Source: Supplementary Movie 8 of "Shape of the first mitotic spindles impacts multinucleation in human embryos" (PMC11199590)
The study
The authors thaw donated, surplus human two-pronuclear zygotes, stain them with cell-permeable chemical dyes instead of injecting DNA or mRNA, and follow chromosomes, spindles and nuclei through the first divisions by confocal microscopy.

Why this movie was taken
It follows a human embryo after cytokinesis of the first mitosis; Supplementary Movie 7 covers the period from prophase to telophase. No genetic change or drug treatment is described. DNA is labelled with SPY505-DNA and microtubules with SPY650-Tubulin; from the frames, DNA appears to be green and tubulin magenta, though the colours are not stated. The paper notes that cytoplasmic granules also take up both dyes. Single merged panel, shown as a 3D view of confocal stacks (about 60 planes, 1.25 µm apart). First-mitosis imaging was done every 10–20 min at 37 °C; the exact interval of this movie is not given, and no clock or scale bar is visible in the first and last frames.

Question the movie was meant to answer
What do the DNA and microtubules in the daughter cells look like after the first division, and does anything change over time?

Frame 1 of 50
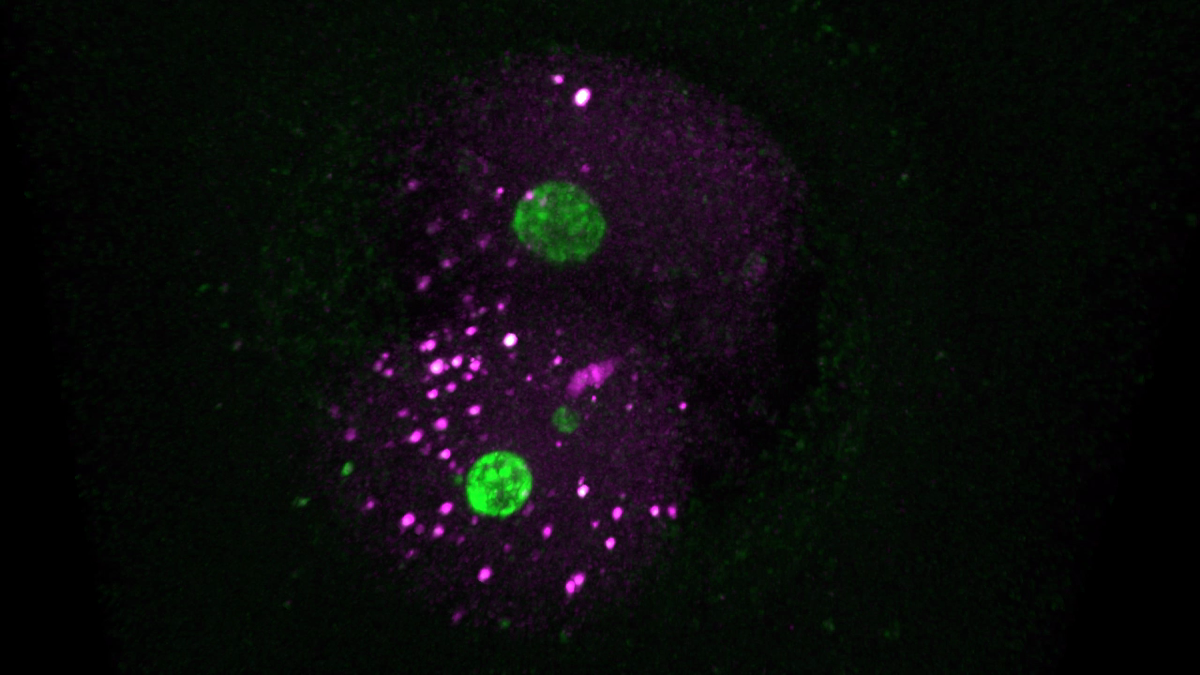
This is a two-cell human embryo just after the zygote's first division, with maternal and paternal genomes now packaged into daughter nuclei. Normally, chromatids separate on the spindle, the nuclear envelope reforms around each set, and the chromatin decondenses. The central spindle is meanwhile compacted into a midbody at the last bridge between the daughters. This first mitosis is known to be error-prone in humans, and lagging chromosomes can end up in micronuclei (PMC9643329). The authors present this embryo as one with a lagging chromosome, so the movie asks what becomes of it once the daughters are in interphase.

Both blastomeres are in interphase: each has a rounded main nucleus with decondensed, textured SPY505-DNA signal, and neither has a spindle. The nearer cell's nucleus is smaller and brighter, with dense chromatin clumps; the other is larger and more even. That could reflect different DNA content or decompaction, but depth in the 3D view could also contribute. The nearer cell also holds a small, faint, round DNA body apart from its nucleus, most likely the lagging chromosome, now probably a micronucleus. Close by, toward the sister cell, an elongated tubulin bundle is probably the central spindle remnant or midbody. A companion movie, probably of the same embryo, ends with this layout: a DNA body left at the edge of the spindle remnant, between two reforming nuclei. Tubulin is otherwise diffuse, and the many bright puncta are most likely dye-accumulating cytoplasmic granules, not microtubule asters.

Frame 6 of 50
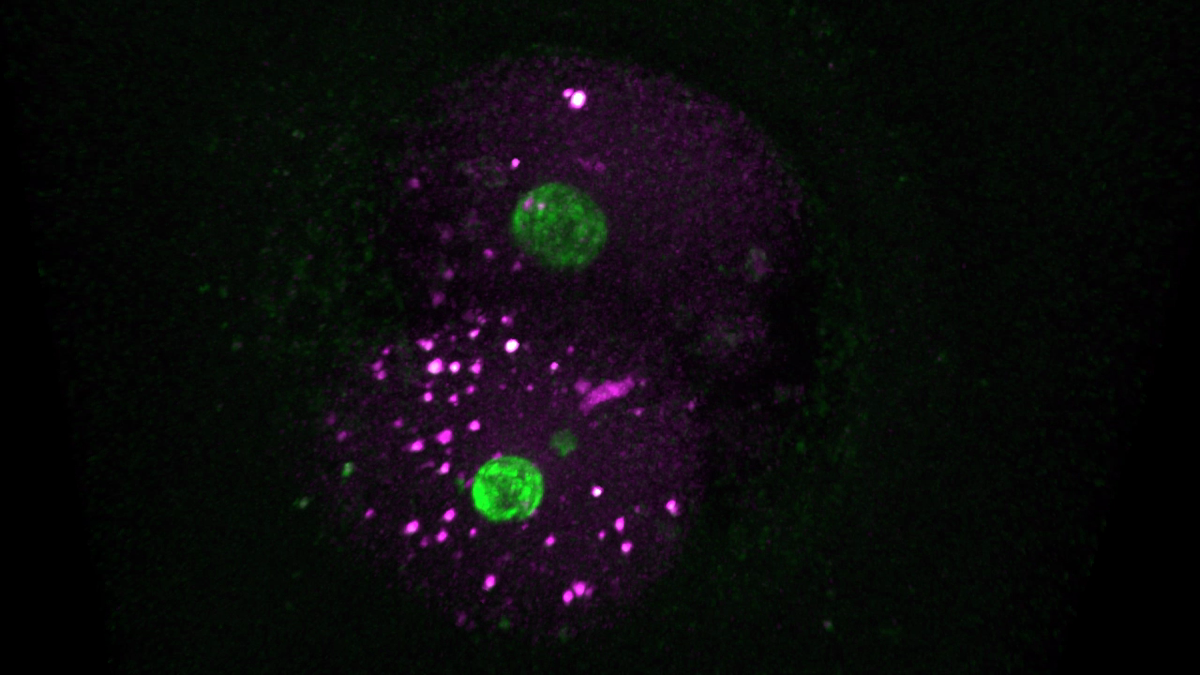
The daughter nuclei are still in interphase and seem to be expanding as they import protein and loosen their chromatin. The nearer cell's nucleus is about 5% wider, and its coarse SPY505-DNA clumps have given way to a finer network with a brighter rim, probably chromatin lying against the nuclear envelope. The sister nucleus grows by about 4% and looks smoother. All of this comes in one imaging step, as the first five frames repeat the same time point, so later time points must confirm the growth.

The probable micronucleus stays separate and faint, but its gap to the main nucleus has roughly halved. More of this comes from the micronucleus moving than from the nucleus's shift or growth, perhaps because cytoplasmic flow or microtubule motors carry it. Nothing shows them fusing.

The tubulin bundle persists, slightly turned and shifted, as expected of stable, bundled midbody microtubules. In mouse embryos such bridges can organise interphase microtubules, but no array radiates from this one.

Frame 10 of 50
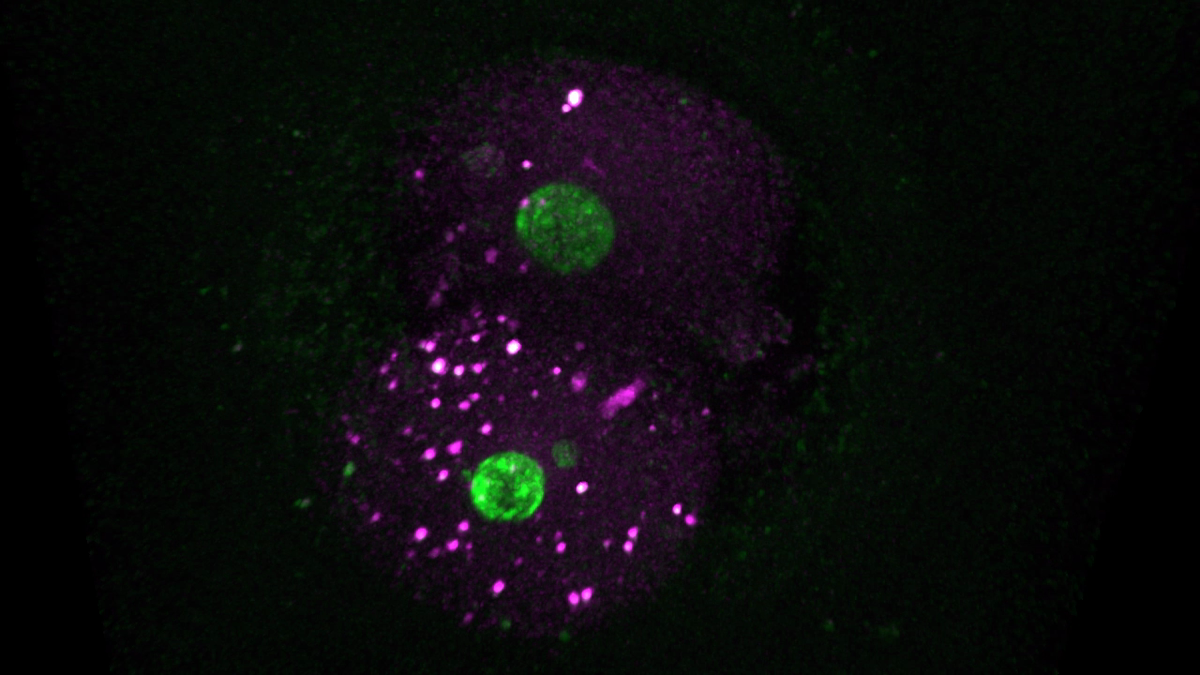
Both daughter nuclei continue to expand in interphase, and this second imaging step supports the growth inferred earlier. Each is slightly wider, and the sister nucleus has become rounder and more even. The nearer nucleus still holds a coarser chromatin network with brighter patches, so it probably lags in decompaction, though different DNA content remains possible.

The probable micronucleus is still a separate body, now rounder and a little closer to the main nucleus. Its persistence argues for its own envelope, but no envelope marker tests this. A much smaller DNA-dye spot stays against the nucleus's opposite side and could be a second fragment or a stained granule.

The tubulin bundle is shorter and steeper, and a round body that touched its end is now apart. The midbody remnant may be starting to disassemble, although rotation in depth could also foreshorten it. Granules shift only short distances and no aster or spindle forms, consistent with a cytoplasm in interphase.

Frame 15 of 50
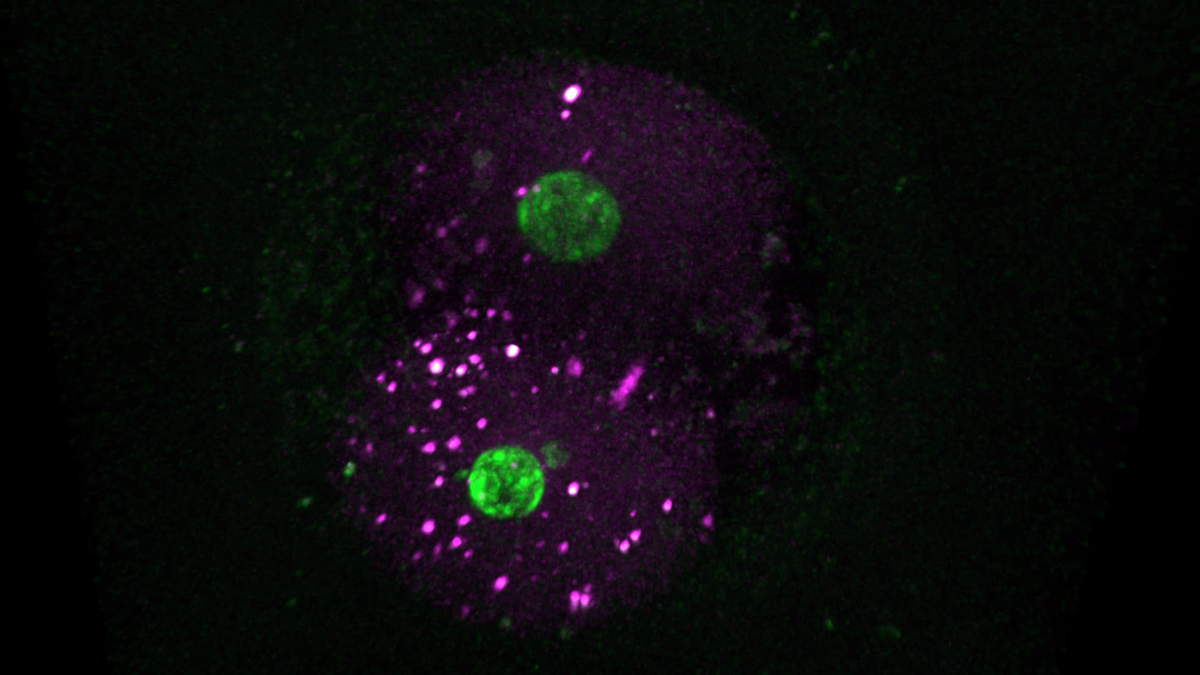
The daughter nuclei remain in interphase and keep growing at a similar pace, each about 3–4% wider than at the last time point. The sister nucleus has fine, evenly spread chromatin, while the nearer one keeps bright clumps and strands around darker areas. The two therefore differ more in chromatin texture than in growth. Those darker areas may be nucleolar precursor bodies excluding DNA, but no nucleolar marker tests this.

The probable micronucleus has closed the gap and now lies against, or almost against, the main nucleus, looking less round. The nucleus hardly moved, so most of the approach came from the micronucleus, probably through cytoplasmic flow or motor transport. Its outline is still distinct, so this is apposition at most, and the two could overlap only in depth. The smaller DNA-dye spot also persists on the opposite side.

The tubulin bundle has turned again but is about as long, thick and bright as before. This weakens the earlier suggestion of disassembly and favours a stable midbody remnant being reoriented.

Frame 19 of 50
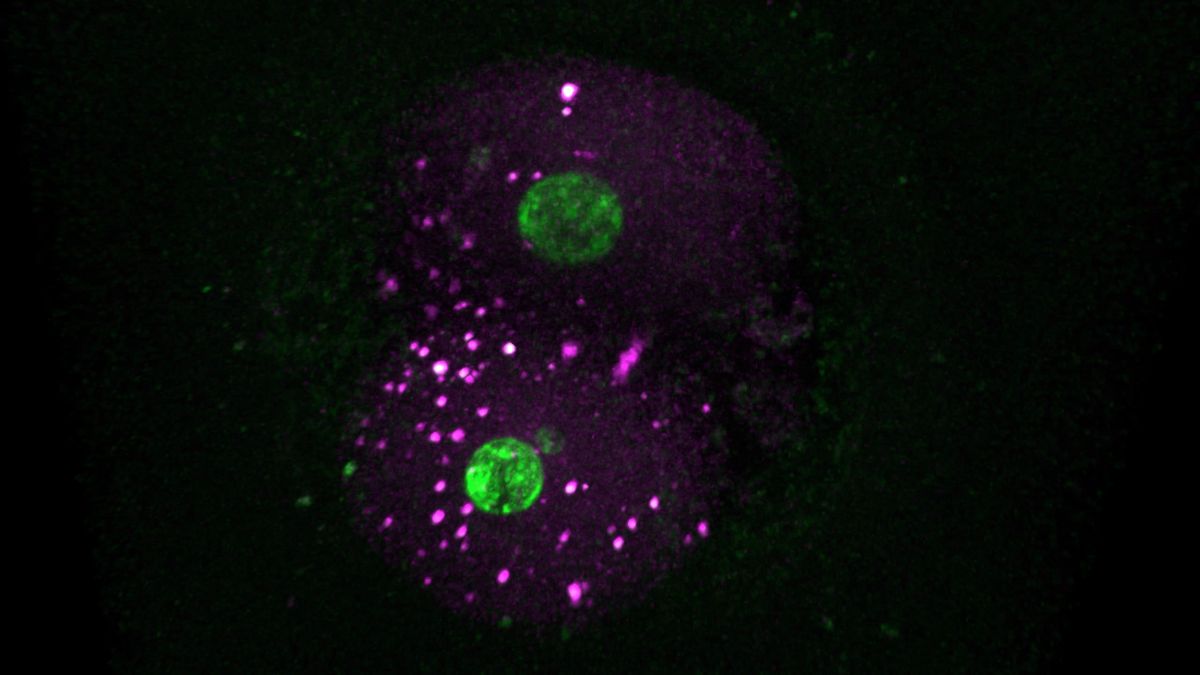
The daughter nuclei remain in interphase and keep remodelling their chromatin while growing by another 2–3%. A dark cleft now runs through the nearer nucleus's chromatin, with bright patches mostly along its edge. This could reflect redistribution around nucleolar precursor bodies or rotation of the nucleus, since its pattern no longer matches the previous one. The sister nucleus stays fainter and more even.

The probable micronucleus remains beside the main nucleus as a distinct body with a dim sector. It was not absorbed when the two met, which fits a separate envelope. The smaller DNA-dye spot on the opposite side is no longer visible; it may have moved behind or against the nucleus, or merged with it, and one view cannot tell.

In the cleft between the blastomeres, two faint rounded bodies with weak tubulin and DNA signal can now be made out; their position and size suggest polar bodies. The tubulin bundle persists, nearer the sister cell, with a faint extension that way. This still fits a midbody remnant, possibly attached at the cell boundary. No spindle or aster forms.

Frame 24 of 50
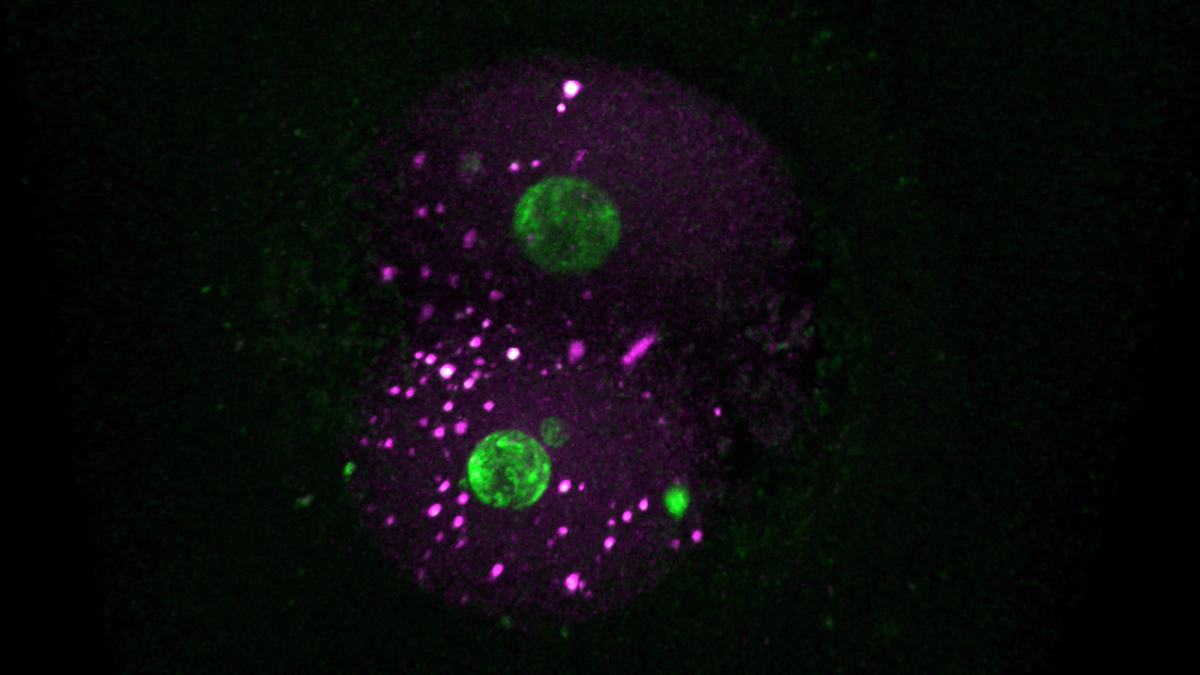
The daughter nuclei remain in interphase and keep expanding and loosening their chromatin, each about 3–4% wider. They also begin to draw together: the distance between them falls by about 5%, mostly because the sister nucleus moves toward the shared cell boundary against the drift of its own granules. This suggests active positioning of the nucleus, probably by the cytoskeleton, though no array is resolved. The nearer nucleus's cleft is gone and its bright patches have spread into a more even network, so the cleft was transient or has rotated out of view.

The probable micronucleus, slightly larger, stays round and separate at the main nucleus's edge, again arguing against fusion. A faint DNA-dye spot is visible again on the opposite side, suggesting the earlier one was hidden rather than absorbed.

A bright, compact DNA-dye body appears near the nearer cell's margin within one imaging step. The nucleus loses no obvious chromatin, so an ejected chromosome is unlikely. It carries no tubulin signal or tail, so it could be an extra sperm head without a visible tail, polar body chromatin or a dye-stained fragment drifting into view. This projection cannot show whether it lies inside the cell.

The tubulin bundle is slimmer, sharper and tilted further, fitting a midbody remnant still being reoriented.

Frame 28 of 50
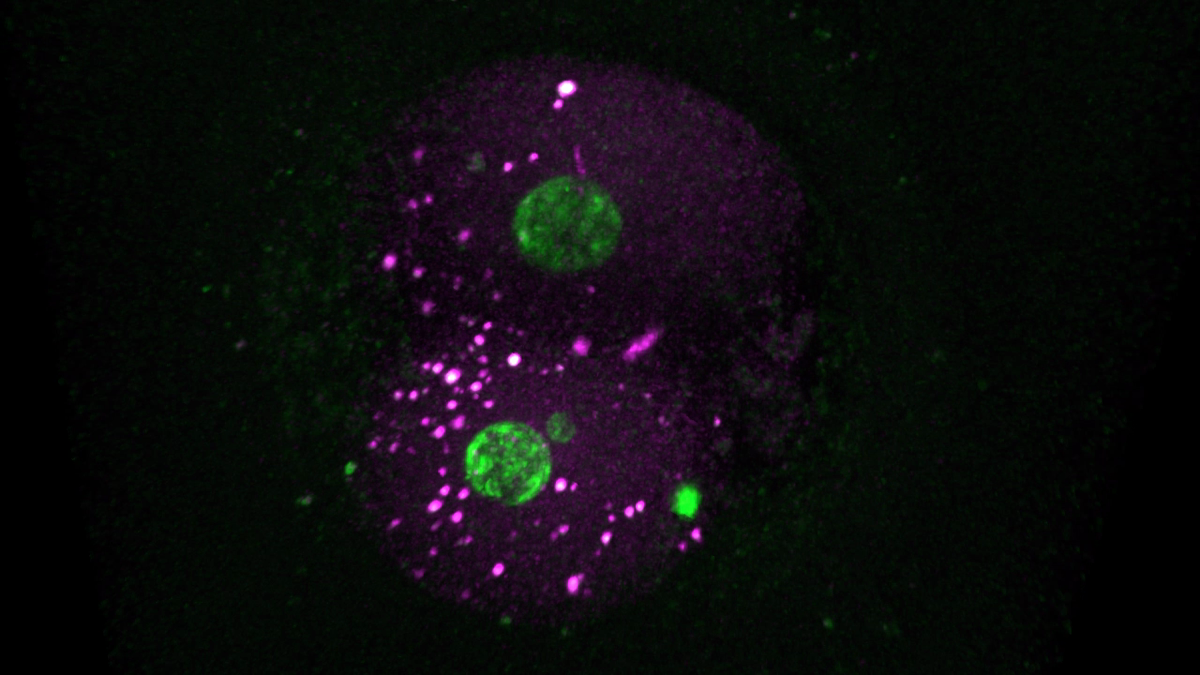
The daughter cells remain in interphase, but their nuclei now differ in pace. The nearer nucleus widens by about 5% and moves toward the sister cell while the granules around it stay put, so the two nuclei continue to converge. Its chromatin breaks into a finer network with strands along the rim. The sister nucleus pauses in growth and shows a few small, brighter DNA foci. These could be chromatin gathering into local domains, or a slight rotation of the nucleus.

The probable micronucleus is again slightly larger and may be expanding by importing protein as well. Its gap to the main nucleus is unchanged, so it keeps pace with the nucleus's moving edge without fusing.

The compact DNA-dye body persists, now brighter, larger and slightly farther toward the cell margin, so it was not a one-off artefact. It may still be coming into view from another depth. A dense body of this kind still fits polar body or sperm chromatin.

The tubulin bundle is less sharply defined, with tapered ends, but no broader, perhaps because it tilts in depth. A thin tubulin strand beside the sister nucleus is now clearer and longer; it could be a microtubule bundle or a sperm-tail remnant, but it forms no aster.

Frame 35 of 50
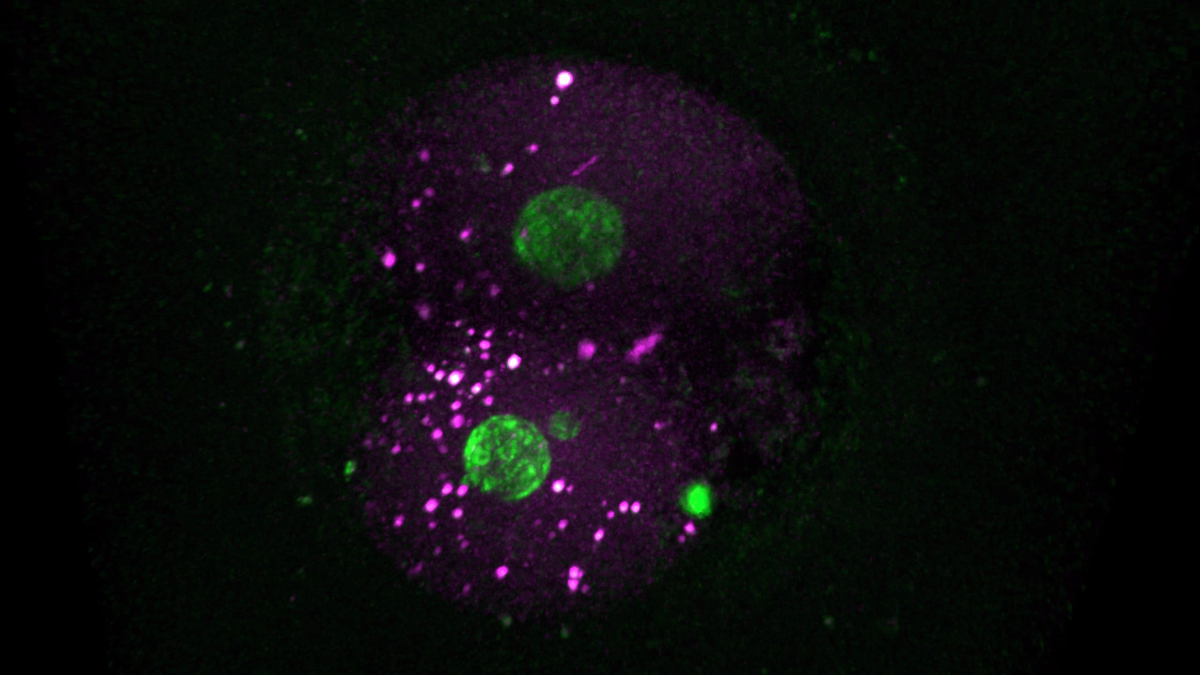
The two daughter nuclei keep converging in interphase. Between them the distance shortens by another 5%, mainly as the sister nucleus moves toward the shared boundary while surrounding granules stay almost still, so the whole embryo is not simply shifting. Both nuclei widen by only about 2%. The sister's small bright DNA foci have faded into a finer, more even texture, so they were not the start of mitotic condensation. The nearer nucleus still has coarse strands, thickest along its rim, so the two remain out of step in chromatin organisation.

The probable micronucleus stays faint and separate, no longer clearly enlarging. The compact DNA-dye body is larger, rounder and slightly farther outward. Its signal is too bright for the display to show whether it is loosening, so polar body or sperm chromatin remains only a possibility.

The thin tubulin strand has swung and lost contact with the sister nucleus while staying straight. It is therefore probably a stiff, free bundle, possibly part of a sperm tail, rather than microtubules anchored at the envelope. The probable midbody remnant barely changes, suggesting its bundled microtubules remain stable.

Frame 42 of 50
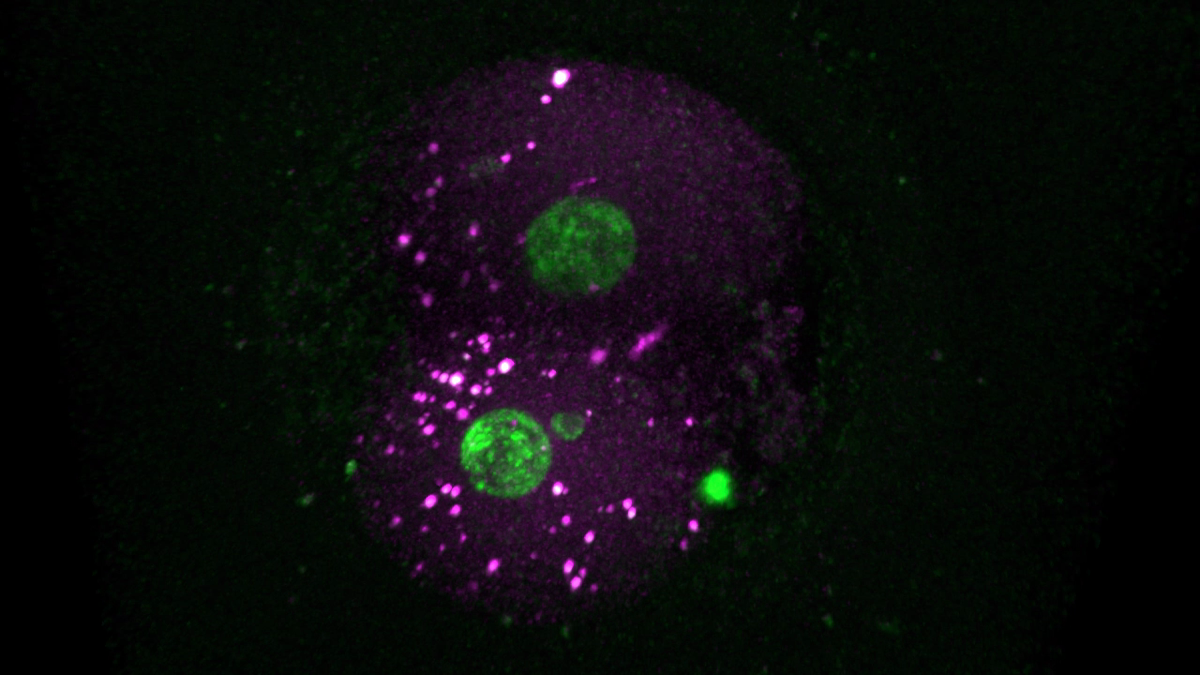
The daughter cells stay in interphase, and their nuclei come closer again by about 5%, both moving toward the shared boundary. The nearer nucleus widens by about 5% while the sister has almost stopped growing. In the nearer nucleus the long strands along the rim give way to shorter pieces and grains, with bright patches gathered on the side away from the probable micronucleus. This fits continued loosening, although rotation could shift the patches. The sister nucleus first looks smoother, then mottled again. Its texture is therefore fluctuating, with no progressive condensation toward mitosis.

The probable micronucleus remains separate and about the same size, but its DNA signal now forms a partial rim around a dim interior. This suggests chromatin lying against its own envelope, though still without a membrane marker.

The compact DNA-dye body moves farther out, to or just beyond the cell edge, which favours polar body or other extracellular chromatin over a chromosome inside the blastomere.

The thin tubulin strand turns, fades and looks slightly bent, weakening my earlier claim that it is stiff. The probable midbody remnant persists, slimmer, with no aster or spindle forming.

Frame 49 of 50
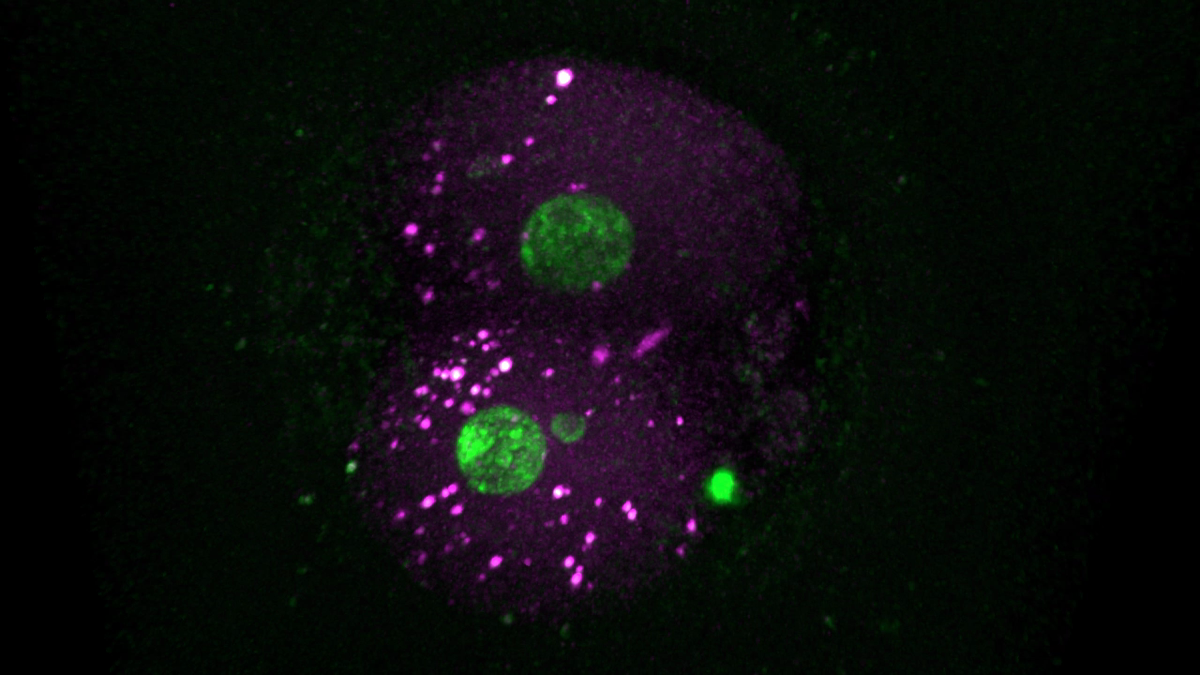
The daughter cells are still in interphase, with chromatin being rearranged inside intact-looking nuclei that have almost stopped growing and, over this step, stop converging. In the nearer nucleus, DNA gathers into a broader bright patch on the side away from the probable micronucleus, leaving grains and small dark gaps elsewhere, while its size holds. The patch stays on the same side, which makes rotation alone less likely and suggests a lasting dense domain. The sister nucleus widens by about 1%, and its mottling gives way to a finer interior with brighter DNA along part of the rim, perhaps chromatin settling against the envelope.

The probable micronucleus does not fuse or clearly grow, and its DNA keeps the partial rim around a dim interior. This persistence strengthens the idea of chromatin held against a separate envelope. The compact DNA-dye body drifts slightly outward. The two faint rounded bodies in the cleft persist with weak tubulin and DNA signal, still fitting polar bodies.

The thin tubulin strand has shrunk to short spots, through disassembly or tilting, whereas the probable midbody remnant persists. No second spindle forms.

